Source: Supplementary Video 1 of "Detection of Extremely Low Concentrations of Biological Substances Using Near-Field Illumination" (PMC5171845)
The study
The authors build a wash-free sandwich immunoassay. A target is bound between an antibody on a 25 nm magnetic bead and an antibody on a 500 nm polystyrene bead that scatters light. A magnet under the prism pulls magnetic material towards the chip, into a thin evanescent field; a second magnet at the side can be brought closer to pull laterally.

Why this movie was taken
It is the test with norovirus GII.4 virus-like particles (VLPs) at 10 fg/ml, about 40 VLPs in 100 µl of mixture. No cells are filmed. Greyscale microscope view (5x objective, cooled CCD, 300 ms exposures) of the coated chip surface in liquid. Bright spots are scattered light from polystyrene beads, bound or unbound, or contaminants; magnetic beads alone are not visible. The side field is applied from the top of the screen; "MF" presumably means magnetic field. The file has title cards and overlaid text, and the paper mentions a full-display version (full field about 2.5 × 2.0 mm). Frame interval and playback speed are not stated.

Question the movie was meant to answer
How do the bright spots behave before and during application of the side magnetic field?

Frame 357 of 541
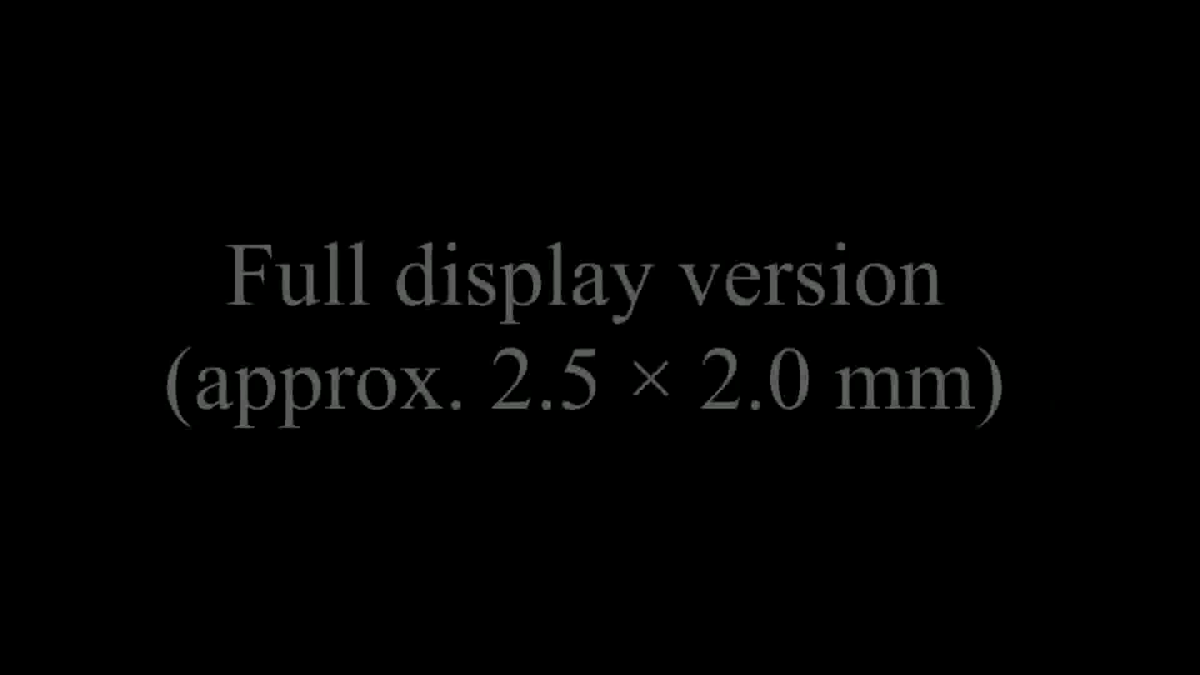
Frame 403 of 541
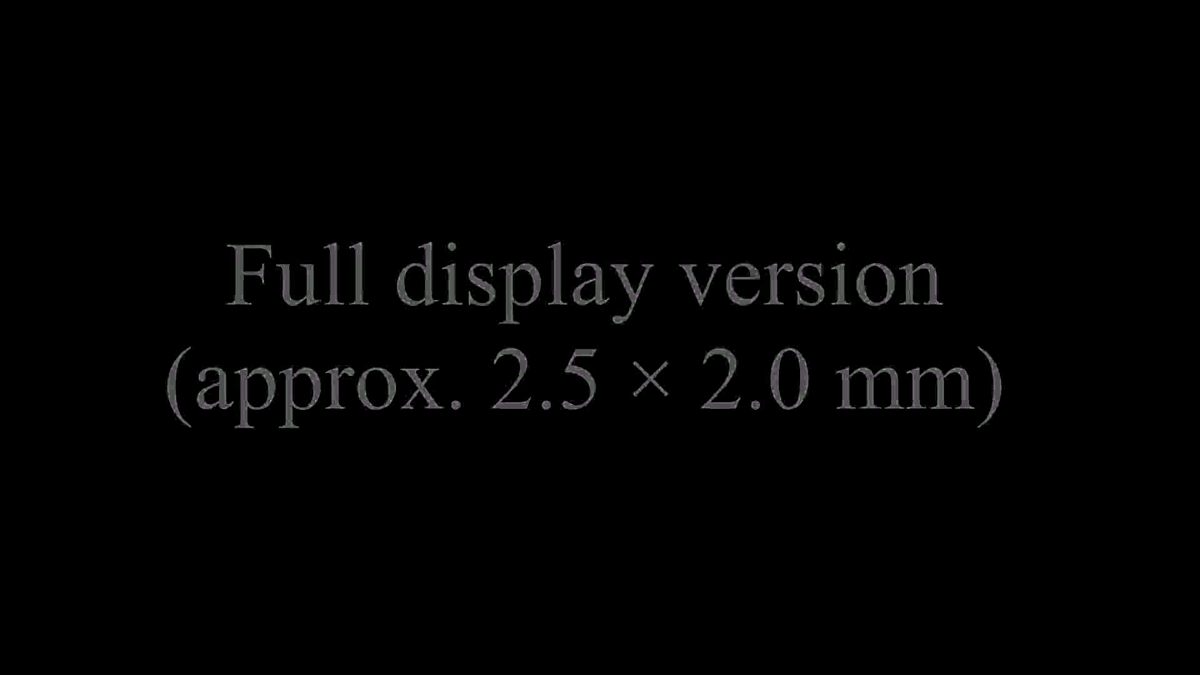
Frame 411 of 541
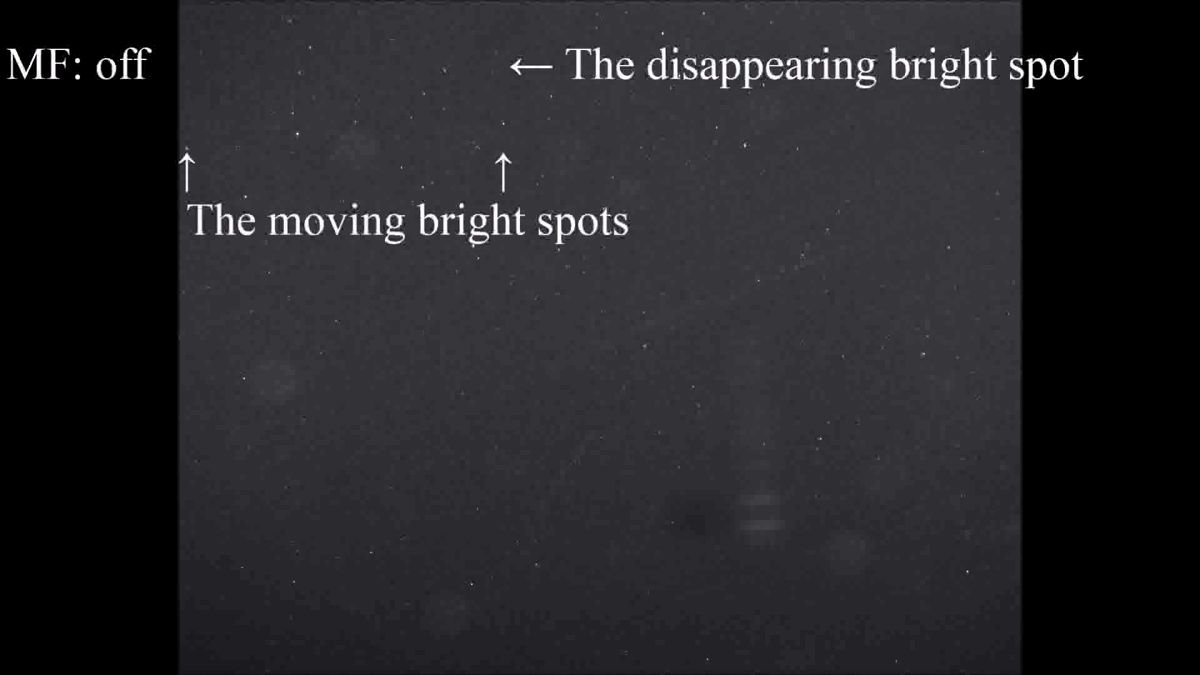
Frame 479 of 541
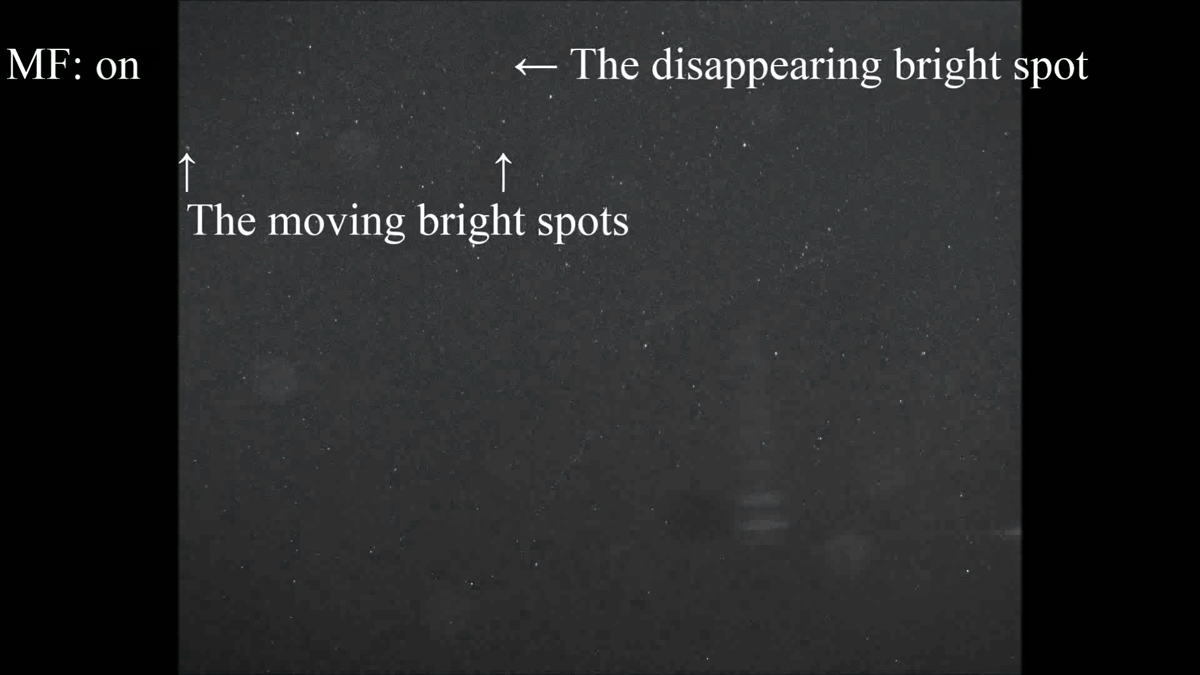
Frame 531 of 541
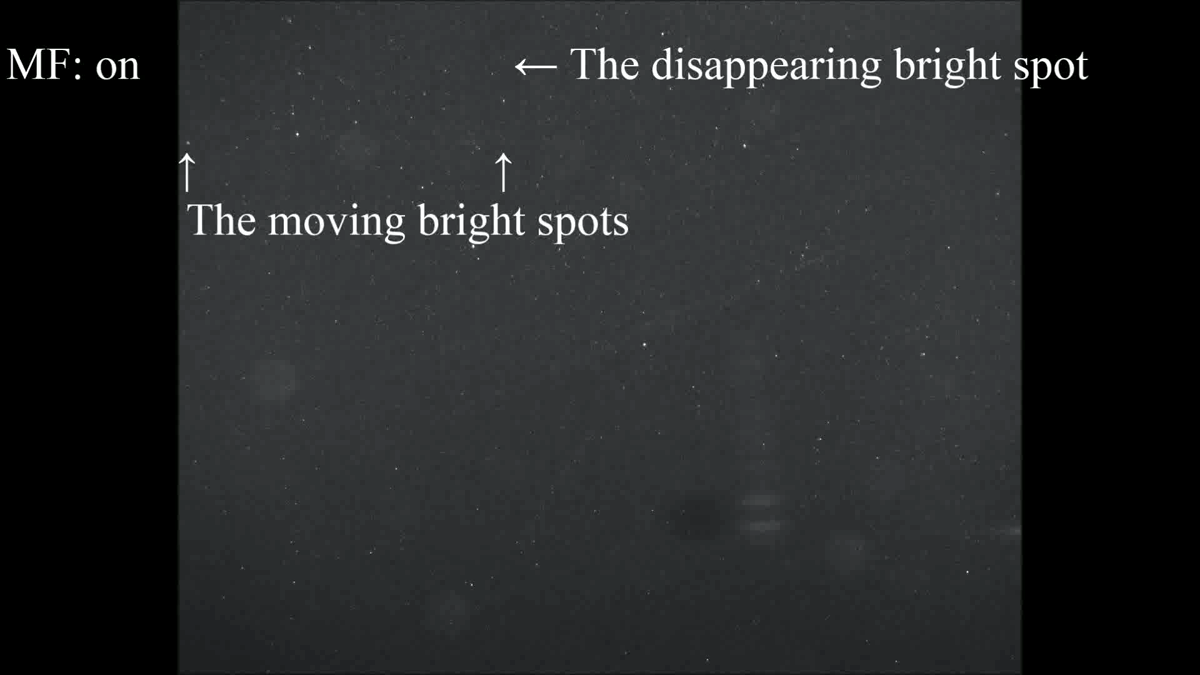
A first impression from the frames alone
A second mover outside the crop follows the same direction but about four times more slowly. Seen: the left particle advances about 17 µm toward the magnet while the central one covers about 70 µm over the same run, and its own neighbours stay put. The difference may report magnetic load per particle, surface drag, partial tethering or a field gradient across the chip. If load dominates, speed could be an analogue readout of how many magnetic beads each complex carries, beyond a yes/no count. This last step is speculation.

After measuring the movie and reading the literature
Two magnet-pulled specks move at fourfold different speeds
In one movie, two light-scattering specks about a millimetre apart start moving toward the same magnet at about the same moment, one about four times faster than the other, and the movie cannot tell whether the cause is how much magnetic material each carries or how strongly each drags on the surface.

In this assay a scattering bead counts as positive if it drifts toward a side magnet. The first reader noticed that the second mover marked by the authors, at the left edge of the full view, travels the same way as the central one but about four times more slowly.

What is missing comes first. There is no field map, no calibrated bead at either site and no measure of magnetic load, so the cause cannot be tested here. The comparison rests on two particles in one run.

The observation is right. Against four stuck reference spots, the central spot travels 69 µm and the left one 17 µm; the whole-run speed ratio is 3.96 (3.77-4.17). With the side field off the left spot does not drift. Both start within the same few image updates. None of 124 other spots measurable throughout the run comes near even the slower mover's speed, and a looser tracker finds no further sustained upward mover.

The ratio is not clearly constant. It rises from 3.4 to 4.9, a rise that a constant ratio plus measurement noise gives in about 4% of simulations. Brownian wandering or leftover image shift may account for part of it. It leans toward changing surface contact of the left spot and against load alone. Brightness fits this loosely: the left spot is steady while the central one flickers, and the illuminating field falls steeply with height. Other measurements point the other way: before the field the left spot jittered at least as much as the central one, and the central spot moves faster when brighter, which simple wall drag would not predict. These rest on few noisy steps.

A rough force estimate is useful. Drag at these speeds is about 17 and 4 fN, while a saturated 25 nm bead should feel well under 1 fN in plausible gradients (assumptions stated). Neither mover is likely to be a single-magnetic-bead complex; clumps, which the authors already mention, are more likely.

A field gradient is disfavoured by the straight tracks 0.94 mm apart but is unmapped. The other two movies have one marked mover each and unstated playback rates.

The paper counts this mover but reports no speeds. Near-wall speed differences among like particles (PMC13081117) and magnetic content from single-object speed (PMC11857336) are known.

Verdict: real and unreported, but ordinary heterogeneity between two particles. Speed as a readout of magnetic bead number is untested. Identical calibrated beads at both sites, and faster, longer tracks, would decide.

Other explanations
1. Field gradient across the chip (about 0.07). The movers are about 0.94 mm apart in x and start about 24 px apart in y. A fourfold force change over that distance would be steep and should bend the tracks; both run nearly straight up. A changing ratio also fits a fixed gradient poorly, although the magnet is moved by hand or mechanism during the run. No field map: disfavoured, not excluded.
2. Partial tether or intermittent sticking of the left spot (about 0.15). For: it slows relative to the central spot. Against: no plateau, residual scatter 0.175 px, the same as with MF off. Stops shorter than about 1 s would be hidden.
3. Liquid flow (about 0.03). The measurable spots are mostly stuck and say little about flow; few freely jittering spots were available and none runs upward persistently.
4. Stage shift or codec artefact (<0.01 for the fourfold difference). Reference spots shift by up to 0.8 px including a jump at frame 480, subtracted. A residual shift of this kind could contribute to the curvature, because it weighs more on the slower spot.
5. Speed as an analogue count of magnetic beads or VLPs: untested. n=2, no load measure. Evidence against a clean readout: the changing ratio and a roughly 1.8-fold spread of speed for one and the same aggregate between pulls in Video 2.

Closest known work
Nearest: PMC13081117 (opened at passages): magnetic microparticles of the same size and susceptibility move at different speeds close to a surface because their wall distance, and so drag, differs. Same: speed heterogeneity near a wall. Differs: 2 µm beads, patterned travelling fields, groups by surface chemistry.
PMC11857336 (opened at passages): cell tracking velocimetry turns single-cell magnetic velocity into haemoglobin content. Same: the analogue readout idea. Differs: calibrated gradient, more than 400 cells per condition.
PMC5171845 (source, opened): same two movers scored yes/no.
PMC5690466 (abstract only): drag of magnetic bead chains.
No follow-up of this biosensor was found. Magnetophoretic immunoassays recalled from memory were not found and stay an untested lead.
Left as new: only the measured 4-fold difference between these two spots in this assay.

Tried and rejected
My first draft said the ratio was not different from constant; the test in a check went against that and it is withdrawn. Separating drag from load by Brownian motion failed for lack of frames and precision. Central step size against brightness correlates at 0.50 over 14 steps, opposite in sign to simple wall drag if brighter means closer to the wall, and too few steps to use. Step sizes of the two movers correlate at only 0.33. Search for unmarked movers: none sustained. First tracking scripts failed and were rewritten. Cross-movie speed comparison rejected because playback rates are unstated.

